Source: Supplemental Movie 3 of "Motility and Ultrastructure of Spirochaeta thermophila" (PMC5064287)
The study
The authors use high-temperature light microscopy, together with electron microscopy, to study the swimming and cell shape of Spirochaeta thermophila, a strictly anaerobic, heat-loving spirochete. Spirochetes are slender bacteria whose flagella (endoflagella) lie inside the cell, between the cell body and the outer membrane.

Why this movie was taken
It is one of several detail clips of live swimming cells, chosen to document cell shape during swimming. Cells (strain DSMZ 6192, no mutant or drug treatment mentioned) were filmed at 65°C under anaerobic conditions in a sealed rectangular glass capillary on a heated upright light microscope. The image is a single greyscale panel with no fluorescent marker or colour; cells show as thin dark or pale lines on a grey background. The frames carry no clock, labels or scale bar. The frame rate of this clip is not stated (another movie of the set was taken at 32 frames per second). The caption refers to one cell, but it is not marked in the frames.

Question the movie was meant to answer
What shape does the cell body have along its length while a cell swims, and how does the cell move?

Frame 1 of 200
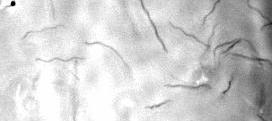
Each thin dark line is a living *Spirochaeta thermophila* cell: a slender, flexible cell cylinder wrapped in a loose outer membrane, with endoflagella confined in the periplasm between them. In other spirochetes, rotary motors anchored near both cell ends and driven by an ion gradient turn these filaments against the cylinder. The body counter-rotates and bends, so the whole cell acts as the propeller, and the sense of rotation at each end decides whether it swims, reverses or flexes in place. At 65 °C without oxygen, near its natural hot-spring conditions, the motors should be fully energised. The movie asks whether a swimming cell keeps one helical shape along its length or takes different shapes in different regions.

At this instant the population already holds several shapes. One cell carries a row of shallow, fairly regular waves along most of its body, whereas others are nearly straight, gently arched or sharply bent toward one end. Such variety fits a pliable body shaped by flagellar torque, although a helix seen in projection or partly out of focus can also look straight or short. Several cells cross or lie close together, so apparent kinks there may be overlaps. A single frame cannot show which cells are swimming.

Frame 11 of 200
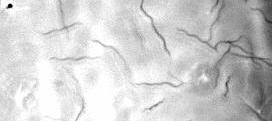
Several cells are now clearly swimming under their own power. Two roughly parallel cells advance in one direction by about a third to a half of a body length, while another travels the opposite way by about two-thirds of its length. The dark particle shifts only slightly, so fluid drift cannot explain these opposing paths. Other cells, including the long arched one, bend with little net travel, perhaps because the motors at their two ends are not coordinated for swimming, or because they are stuck to glass or neighbours.

Shape is not fixed along a swimming cell. The fastest one leads with a gently wavy, nearly straight front and trails a stronger bend, and the regularly waved cell looks flatter as it advances. Among the crossing cells, one end hooks first one way and then the other, probably a bent end gyrating as its periplasmic flagella rotate, although overlap makes tracing uncertain.

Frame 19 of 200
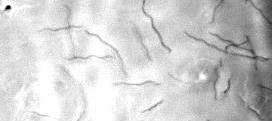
Several cells keep swimming along their own axes, which supports active propulsion by flagellar torque within the cell. The fast swimmer continues by a little under half its length, its front still nearly flat and its rear bend relaxing into a low wave, so the strong trailing hook was transient. A neighbour advances about a third of its length the opposite way. A third, crossing a near-stationary cell, glides through with a slim, straight leading end and a curved rear.

The kinked cell at the upper centre gains almost no ground but alternates between zigzag and nearly straight. Probably its bent body is rolling and presenting different projections, though true bending would look similar.

The tangle now resolves into separate cells: one slides out lengthwise, another withdraws, and a third keeps a hooked end that changes direction. The loop that briefly formed there was at least partly overlap. So far, straighter fronts with more bent rears recur among swimmers, but not in every cell.

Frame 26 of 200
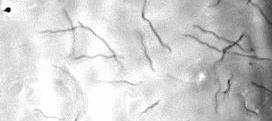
Propulsion continues without a visible reversal in the swimmers that can be followed, so their flagellar motors probably keep turning in a sense that sustains one direction. The fast swimmer gains another just under half a body length, with a flat front and a low rear wave. A neighbour slides slowly the opposite way. The long arched cell flattens and advances along its axis by about a fifth of its length, so it is not simply stuck.

One swimmer weakens the straight-front pattern: the upper cell of the parallel pair moves about a third of its length with small waves on its leading half, while its partner barely moves.

The kinked cell stays in place, its free end hooking, straightening and hooking again, as expected of a gyrating end. In the tangle, a sharply bent cell seems to feed its body around the bend: one limb lengthens as the other fades. A second cell reaches the same spot, so they may be confused, and fading could be focus loss.

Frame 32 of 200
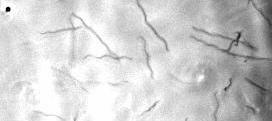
The cells keep swimming along their own axes, and their ends are the most changeable part of the body. The diagonal cell and the wavy horizontal cell it crosses slide in different directions, each by about a fifth of its length. The horizontal one keeps shallow waves along much of its body as it advances, another exception to the straight-front pattern. The mid-field cell fits it better, gliding with a fairly straight front while its trailing end hooks over.

In the tangle, the short dark cell withdraws its lower limb step by step, yet its upper end gains no matching distance and finishes as a compact zigzag. The cylinder is unlikely to have shortened. Probably it tilted toward the optical axis or coiled, as its darkening suggests.

The upper cell of the parallel pair barely travels, but its free end hooks, waves and flattens within a few frames, consistent with gyration by periplasmic flagella at that end. The earlier fast swimmer becomes too faint to follow, probably by leaving focus.

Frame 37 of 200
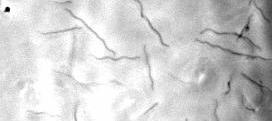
The upper cell of the parallel pair now appears to reverse, the first likely reversal here. The end that led it out of the tangle has stopped advancing and draws back the same way by about a sixth of its length, so it is becoming the rear. While it led, that end carried only small waves. Now it grows large waves and flips from one side to the other in successive frames while its far half changes less, as expected if periplasmic flagella swing that end. In Leptospira the leading end is spiral and the trailing end hooked, and the shapes switch when the gyration reverses (PMC8837006), so motor switching at both ends could explain this exchange too. The true rate may be faster than the frame rate can show.

The wavy horizontal cell advances about another fifth of its length with its shallow waves intact, and the diagonal cell backs out of the crossing, about a tenth of its length the opposite way. The mid-field cell gains about a quarter of its length with a fairly straight front; its hooked rear straightens, kinks briefly and straightens again, so that bend is dynamic.

In the tangle, the compact dark cell sends out a slim, straight upper limb as its lower one withdraws. This supports temporary coiling or tilting over shortening. The dark knob moving upward with it may be a remaining loop.

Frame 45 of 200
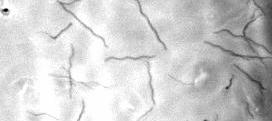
The cells keep swimming along their own axes, and the tangle now shows how far a body can fold. Over a few frames the compact dark cell opens from a knot into a hairpin with two limbs side by side, then into a slim arc. The dark knob was therefore probably a tight fold or loop, and the apparent shortening was reversible, as expected of a flexible cylinder. A lower limb also sharpens below the crossing, but it may belong to a second cell.

The upper cell of the parallel pair sustains its reversed course by about another quarter of its length, its gyrating end trailing, so the turnaround was more than a change of end shape; its neighbour slides the same way with gentler curves. The mid-field cell gains about a third of its length. The wavy horizontal cell gains about a quarter, its waves lower but still present.

At the left, a nearly straight cell becomes wavy and then sharply V-shaped with little net travel. One limb fades, so it probably tilts out of focus, and the bend may be partly a projection.

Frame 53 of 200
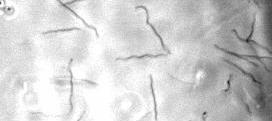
Several cells now swim with the hooked end at the back, which strengthens the idea that the trailing end commonly takes the bent, gyrating shape. The upper-centre cell and its roughly parallel neighbour travel in opposite directions, yet each keeps a straighter body and a hooked rear. The vertical cell at the left advances about a quarter of its length while its trailing tip hooks to one side and then the other.

In the tangle, one cell's free end alternates between an arch and an upturned hook about every four frames as the cell draws away from that end. Periplasmic flagella probably turn this bent end, but the sampling may hide a faster rotation.

The wavy horizontal cell still breaks the pattern, gaining about a quarter of its length with shallow waves throughout. The V-shaped cell opens within three frames into a nearly straight rod with little net travel, so its bend was reversible, whether true flexing or partly projection.

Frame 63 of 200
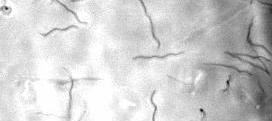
The upper-centre cell appears to reverse, as the upper cell of the parallel pair did earlier. Its hooked upper end, previously at the rear, straightens and leads out of view as the cell backs away from the wavy horizontal cell by about a fifth of its length. The opposite end hooks briefly as it becomes the rear. A change in flagellar rotation at both ends could exchange their shapes like this, though neither rotation is visible.

Below the tangle, a cell advances with a long, flat front and wavy rear, while its neighbours slide the opposite way. The mid-field cell keeps moving, and its trailing end forms an S only at the end of the interval. The wavy horizontal cell gains about a third of its length.

In the tangle, the gyrating rear of the pair's upper cell withdraws past the upright limb, supporting at least two cells there. A short, dark cell alternates between an S and a compact, knobbed form without travelling, probably a tilted body turning in place; sampling may hide its true rate.

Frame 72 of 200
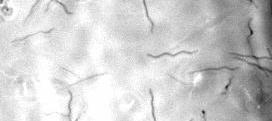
A cell near the upper left switches from shape change in place to rapid swimming. Its low waves flatten with almost no travel until about frame 67, then it glides away by over half its length with a straight front and a slightly wavy rear. Its flagellar motors probably shifted into a combination that gives net thrust, though release from the glass could also start such a run.

The upper-centre cell withdraws by about another third of its length while its new rear tip flicks between sides, strengthening the case for reversal. The wavy horizontal cell gains about a third with its waves retained, and the cell below the tangle about a quarter. The mid-field cell hardly travels while its visible end alternates between S-shaped and straight, so bending alone does not ensure progress.

In the tangle, the gyrating end pulls clear of the upright cell, so their apparent joint bend was an overlap. The upright cell's kink smooths into an arc and returns, and the short dark cell again alternates between knob and hook, consistent with turning.

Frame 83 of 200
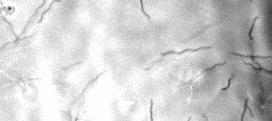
The upright cell in the tangle separates bending from swimming: its free end cycles through shapes while the cell stays put. Within about seven frames its kink becomes a hook, then an S, then a nearly straight limb with a short, dark tip, before a lower bend returns. Periplasmic flagella probably make this bent end gyrate, and the tip darkens when it points along the optical axis. The rest of the body is too defocused to show whether it counter-rotates.

Other cells convert torque into travel. The wavy horizontal cell advances nearly a third of its length; its waves flatten midway and return smaller, so their height is not fixed. The cell below the tangle gains about a quarter with a straighter front and wavy rear, and the upper-left runner about half. The upper-centre cell continues its reversed course.

At the lower right, an apparent hairpin forms where two limbs that entered separately meet, so it is probably an overlap of two cells.

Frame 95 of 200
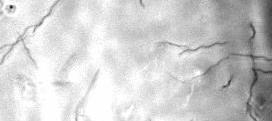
The cell below the tangle probably reverses. Its advance slows until about frame 90; then its formerly wavy rear straightens, leads, and carries the cell back by about a fifth of its length. As in the earlier reversals, end shape changes with direction, although overlap with the horizontal cell hides the join. It now meets that stationary cell end to end, making one apparently bent body.

At the upper left, cells swim through one another's paths without stopping, so the star-shaped crossing is mostly overlap, not attachment. One cell draws its rear through while its front emerges beyond, and a second slides through in another direction with a straight front and kinked rear. A third has a wavy, hooked leading end, so end shape alone does not identify the rear.

The wavy horizontal cell advances about another third of its length, its waves persisting, as another cell comes into focus beside it. The upright cell's free end still flips between hooks without net travel. A lower cell extends upward to meet it while a sideways neighbour withdraws, so the long, branched outline is probably several cells. The short dark cell keeps changing shape in place, consistent with turning without thrust.

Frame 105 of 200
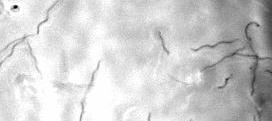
The tangled cells keep turning their ends through depth, and only some of them gain ground. The upright cell's free end shrinks to a dense dot by frame 103, then opens two frames later into a wide, cane-like hook. That supports tilting or folding along the optical axis over real shortening, as expected of an end swung by periplasmic flagella. The short dark cell also passes through a dot and reopens as an S without travelling.

Beside them, the apparent bent cell proves to be two: the cell that turned back below the tangle, now an oblique swimmer, pushes its straight tip past the bend by about a quarter of its length, while the horizontal body stays. Its sustained return supports the reversal. The lowest end of the tangle draws upward as a sideways neighbour withdraws, so the branched outline was several cells.

The wavy horizontal cell gains about a quarter of its length with waves intact. Its recent companion, once separated, swings from oblique to nearly upright within about three frames; its upper end is defocused, so bending and whole-body turning cannot be distinguished.

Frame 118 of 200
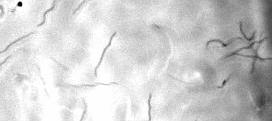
The wavy horizontal cell now makes a hooked rear while it swims, so the exception I kept citing was temporary rather than a fixed body form. Its waves flatten by about frame 111. Its trailing end then rises into large waves, nearly flattens, and curls into a hook with a dark spot as it gains about a third of its length. Its periplasmic flagella probably began swinging that end, perhaps after a change in motor output, though the sampling could miss faster turns.

Straighter swimmers travel further: the oblique one gains about half its length, and another advances about two-thirds, pulling away from a lower cell that had seemed to be its continuation.

The upright cell's free end keeps cycling through S, dot, rod and hook without travelling. The limb below withdraws upward and fades, so it may belong to another cell or be leaving focus. The wavy cell's former companion shrinks to a dot within four frames while a pale, curved trace appears beside it, probably its defocused body as the end tilts through depth.

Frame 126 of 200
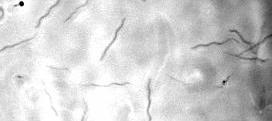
The wavy horizontal cell appears to reverse: its hooked, formerly trailing end opens within about a frame and then leads, taking the cell back the way it came by roughly a fifth of its length. Shallow waves return along its front, while the opposite end briefly seems to curl beside the upright cell before it slips free. As in the earlier reversals, the ends change shape with direction, probably because flagellar rotation switched at both ends. Opening of the hook explains only the first part of the advance, and overlap leaves the loop uncertain.

The upright cell's free end opens from a U into a slanting rod with a hooked tip. Below it, the horizontal body that had long held its place starts to swim, sliding past the oblique cell in the opposite direction, so the V they briefly formed was an overlap. Switching of its motors or release from a hold could start such a run. The short dark cell repeats its S and dot forms without travelling, consistent with turning in place.

The mid-field oblique swimmer gains about a third of its length as its faint rear hook straightens, so a swimmer does not need a persistent rear hook.

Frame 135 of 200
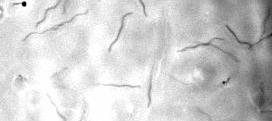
The wavy horizontal cell sustains its reversed course, travelling about another 30% of its length, so the turnaround was more than an opening hook. Its new rear dips, flattens and turns up repeatedly while the leading half keeps low waves, as expected if periplasmic flagella now swing that end. A neighbour slides obliquely behind it by more than half a body length; their fork is therefore an overlap.

The mid-field oblique swimmer complicates the hooked-rear pattern. It advances about a quarter of its length, but slows after about frame 131 as its leading end bends over. Changed motor output there might reduce thrust, though tilting is possible.

The upright cell's free end opens from its hook and stays mostly straight, so its gyration weakens or pauses; the cell touching its base withdraws. At upper left, two opposing swimmers slide together into one apparently overlong cell. The short dark cell still cycles between dot and S without travelling.

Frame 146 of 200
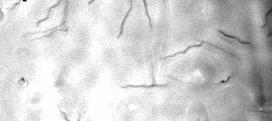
The mid-field oblique swimmer regains speed as its bent leading end straightens, supporting a link between that bend and its earlier slowdown. It is nearly stationary until about frame 137, when the end comes almost in line with the body. It then draws its rear forward with only gentle waves, gaining about a third of its length in all. Motor output at the leading end may have changed back, though the bend could also follow from a load on the cell.

The wavy horizontal cell continues its reversed course by about a third of its length. Its upturned rear draws into the fork and disappears against its oblique neighbour, making a false arch. That neighbour does not swim steadily: between about frames 135 and 141 it seems to back by a fifth to a quarter of its length, then advances again. This suggests brief switching of its motors, though its overlapped end is hidden and its visible end also bends.

Below it, a nearly straight cell with small ripples glides steadily by over half its length, without an obvious rear hook. It crosses a vertical cell withdrawing at right angles, so their T is an overlap. The overlong upper-left outline resolves into two side-by-side cells. The short dark cell still changes shape without travelling.

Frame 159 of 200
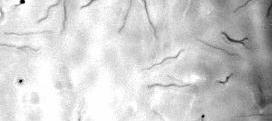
The oblique neighbour probably reverses, this time more lastingly. It first slides clear of the wavy cell by about a quarter of its length, pauses near frame 150, then returns about as far along the same axis. Its straight body shows a low bend at the rear but no obvious hook after turning, so a switch in flagellar rotation need not leave a strongly hooked end.

The wavy cell continues the opposite way by about half its length, with a slim, straighter front and a rear tip that flattens and turns up again. Their separation confirms the false arch. The rippled cell below also glides about half its length, while its former crossing partner fades, probably from focus.

At upper left, two cells now run the same way, so one may have reversed since my opposing-swimmer reading.

The dark cell beyond the arch is the limb of the former upright cell, now lying across the field. It arches, straightens and bends without net travel; its final fork may be an overlap. The short dark cell still changes shape in place.

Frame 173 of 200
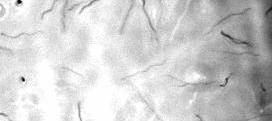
The oblique neighbour sustains its reversed course, which strengthens the reversal reading: it travels another 40% or so of its length, still without an obvious rear hook. The wavy cell moves nearly half its length the opposite way, but its upturned rear levels, dips briefly near frame 168 and then lies almost in line. Steady progress therefore does not need a persistent rear hook.

The rippled cell gains over half its length, its rear curling only briefly. Its front reaches the short dark cell, which keeps switching between S and knob in place, so their joined outline is an overlap. At the upper right, another cell glides into view with a fairly straight front and bent rear.

The dark arched cell straightens without net travel. Its fork closes by about frame 164 with no second cell seen withdrawing, so a rapidly swinging end now seems as likely as overlap. Near the lower edge, a dot opens into a slim, curved limb, probably an end tilting into the focal plane.

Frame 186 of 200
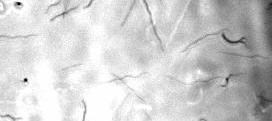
The swimmer entering at the upper right now shows the regional shape pattern clearly: it advances by about half its length with a nearly straight front, while its rear turns up, curls over, turns up again near frame 184 and curls over once more. This fits thrust accompanied by gyration of the trailing end, driven by periplasmic flagella, though sampling may hide a faster cycle.

Other swimmers cross freely. A diagonal cell pushes its leading end through and beyond the wavy cell, which itself gains over a third of its length on its reversed course, so their X is an overlap. From about frame 182 the diagonal tip starts to draw back, perhaps another reversal, although focus loss could shorten it too. The oblique neighbour is elsewhere, beneath the dark arched cell, and barely advances. A similar crossing forms at upper left as the upright cell there withdraws.

The dark arched cell bends from a shallow S into a broad bow without net travel, and its forked end reopens as two parallel strands. That weakens my swinging-end explanation: two closely paired cells, or one folded back on itself, now seem more likely. The short dark cell still alternates between knob and S in place.

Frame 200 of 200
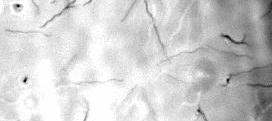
The oblique neighbour probably reverses once more. Near frame 188 it stops, then slides back beneath the upper-right swimmer by roughly a third of its length, so the long arch they now form is an overlap. Its body stays nearly straight, again without an obvious rear hook. One cell turning this often suggests repeated switching of its flagellar motors.

The upper-right swimmer again shows a straighter front with an actively bending rear. It gains nearly half its length while its rear kinks up, levels, turns up near frame 195 and then drops, consistent with gyration by periplasmic flagella. The rippled cell runs past the short dark cell until only its rear lies beside it; the dark cell stays put, still alternating between S and knob. The wavy cell gains about half its length as the diagonal cell draws back out of their X, which supports that cell's reversal.

Strong bending again occurs without travel. The dark arched cell deepens to a U, then by frame 193 its smooth end drops and the body becomes S-shaped. Its forked end keeps two strands, still favouring paired cells or a fold. Near the lower edge, a cell enters with a hooked leading end, then stalls after about frame 191 while that tip keeps changing shape.

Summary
*Spirochaeta thermophila* cells swim as flexible bodies driven by internal flagella. In other spirochetes, motors near both ends turn periplasmic flagella against the cell cylinder, so the body counter-rotates and bends; neither rotation is resolved here. The clip has no clock or stated frame rate, so times are frame numbers.

From frames 1–11, cells moved in opposing directions along their own axes, which drift cannot explain. The wavy horizontal cell advanced steadily, about one body length every 33 frames, with shallow waves until about frame 111; it then flattened, hooked its rear and, by frame 126, reversed and swam back to the end. Other likely reversals came in the upper cell of the parallel pair (27–33), the upper-centre cell (53–63), the cell below the tangle (about 90) and the oblique neighbour, which had long stayed still and then turned near 150 and 188, perhaps also briefly at 135–141. In the tangle, a compact cell opened through a hairpin into an arc (37–45). The short dark cell alternated between S and knob without travelling. Many forks, arches and X shapes were overlaps of crossing cells.

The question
The movie answers this partly. The body has no single fixed shape while swimming: regions differ and change within a few frames. A straighter front with a bent or hooked rear is common (45–53, 173–200), but not a rule. The wavy cell travelled with waves along much of its body (32–105), and the rippled cell and oblique neighbour lacked a persistent rear hook (135–200). Cells move lengthwise, often reverse without turning around, and swing their ends, consistent with periplasmic flagellar torque. Projection, focus loss, overlap and sampling prevent distinguishing helical from planar waves, or measuring rotation. The captioned cell cannot be identified.

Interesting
1. End shapes changed with direction in four likely reversals. In the clearest, one end carried small waves while leading and large swings once trailing (19–57). The oblique neighbour kept no obvious rear hook. In Leptospira the leading end is spiral and the trailing end hooked, and reversed gyration exchanges them (PMC8837006); a similar switch may act here, with hooking optional. Confidence is moderate. High-speed three-dimensional tracking, with chemotaxis mutants if obtainable, could test this.

2. Some cells bent vigorously without travelling, notably the short dark cell throughout. Leptospira cells with two matching ends rotate without net migration (PMC8837006), so its motors may oppose each other, or it may be tilted or stuck to glass. I am confident of the lack of travel, but not of its cause. Coated capillaries, optical-trap release and focal stacks would separate these.

3. The mid-field oblique swimmer almost stopped while its leading end was bent (133–137), then resumed its earlier pace as it straightened. Leading-end shape may control thrust, or an outside load may cause both changes. Confidence is low, from one cell. Correlating end curvature with speed across many isolated cells, and in media of different viscosity, would test it.

